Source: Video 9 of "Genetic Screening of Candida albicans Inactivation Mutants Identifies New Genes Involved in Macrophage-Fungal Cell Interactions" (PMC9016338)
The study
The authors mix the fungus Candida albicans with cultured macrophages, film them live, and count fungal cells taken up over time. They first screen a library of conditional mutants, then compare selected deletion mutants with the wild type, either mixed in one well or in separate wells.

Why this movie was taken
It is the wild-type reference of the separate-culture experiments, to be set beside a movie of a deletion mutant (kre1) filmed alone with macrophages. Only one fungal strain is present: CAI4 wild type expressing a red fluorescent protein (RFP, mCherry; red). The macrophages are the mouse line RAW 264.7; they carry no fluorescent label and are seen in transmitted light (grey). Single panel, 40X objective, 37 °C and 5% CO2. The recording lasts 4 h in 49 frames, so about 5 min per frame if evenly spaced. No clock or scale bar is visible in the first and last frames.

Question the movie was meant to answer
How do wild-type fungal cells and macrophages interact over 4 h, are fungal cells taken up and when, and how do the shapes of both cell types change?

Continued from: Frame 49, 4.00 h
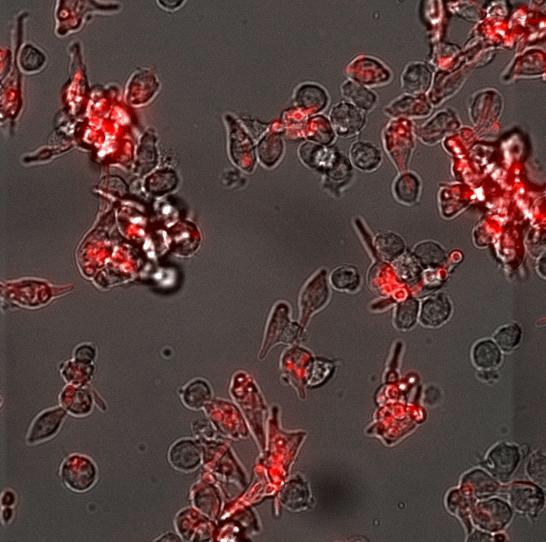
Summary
RAW 264.7 macrophages crawl to *Candida*, bind it and engulf it, while the fungus can make itself harder to swallow by elongating. At 0 h the fungi are budded yeasts, mostly free, among rounded, clumped macrophages. By 0.5 h macrophages forage, and some show RFP within their outlines. The first germ tube starts at about 0.5 h and more follow from 0.75 h, without macrophage contact; other fungi stay budded. Between 1 and 2 h uptake becomes extensive, with several fungi per cell; single captures take about 10 to 15 min. From about 1.5 h macrophages also seize filaments from tip or base, and sometimes reel them in. Some fungi probably keep growing after capture: straight RFP rods appear in loaded cells from about 1.5 h, and one projection more than doubles by 3 h. Stiff cargo stretches macrophages into teardrops and spindles, often reversibly. Actin–myosin folding of swallowed hyphae is known in such cells [PMC8053999]. From 3 h long or multi-celled targets are often held only partly, and some fungi reappear. One loaded macrophage turns knobbly from 3.33 h and probably dies. At 4 h macrophages remain motile, gathered in loaded groups, and few fungi are free.

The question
The movie answers this partly. Uptake clearly occurs: compare the mostly free yeasts at 0 h with multiply loaded macrophages at 1.67 h and RFP-filled groups at 4.00 h. It begins by about 0.5 h and is extensive between 1 and 2 h. The clearest single events are a budded pair taken from contact at 1.67 h to full enclosure at 1.83 h, and germinated fungi taken tip-first between 1.50 and 1.83 h. In J774 macrophages, wild-type engulfment averaged 6.7 min and hyphae were slower [PMC3305454], in line with this. Shape changes are well shown: germ tubes at 0.50–1.67 h, and tapered or angular macrophages from 1.67 h, prominent at 2.75–4.00 h. Exact counts and complete engulfment are not resolved, and hyphal growth inside macrophages is inferred, because one plane cannot separate inside from overlapping. Fungal killing is not reported. The second wild-type movie shows the same sequence; in the kre1 movie more fungi, many germinated, seem free at 4 h by eye, but one uncounted field is no test.

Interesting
1. Macrophage-associated fungi look brighter in RFP than free ones. An uneaten pair at lower left fades roughly tenfold between 0.33 and 4.00 h while loaded groups brighten. Expression or physiology may change after uptake, but focus, overlap or display scaling could explain it. I am sure of the contrast, unsure of the cause. Test with raw z-stacks, an outside-only wall stain and a constitutive second reporter.

2. Free fungi grow unevenly. The isolated left tube lengthens slowly but continuously and adds a second outgrowth by 2.67 h, whereas the lower-left pair never germinates through 4.00 h. Nutrient limitation is possible (CAI4 is known as a uridine auxotroph, unless complemented), as is quiescence or death. I am sure of the difference. Test with uridine, viability dye and fungus-only wells.

3. Macrophages appear to share fungi: two pull one target (2.75–2.92 h), and a streak seems to span two cells (4.00 h). This could stall phagosome closure or bind aggregates together. I am moderately sure of pulling, less of spanning. Test with membrane and actin reporters in 3D, and myosin inhibition.

4. Growing cargo may harm its host: the macrophage that becomes knobbly (3.33–4.00 h) first had a filament tip through its edge (2.92–3.25 h). Pyroptosis is a known route of macrophage death by *Candida* [PMC4072798], but this is one cell and its cause is a guess. Test with a membrane-integrity dye and a caspase-1 inhibitor.

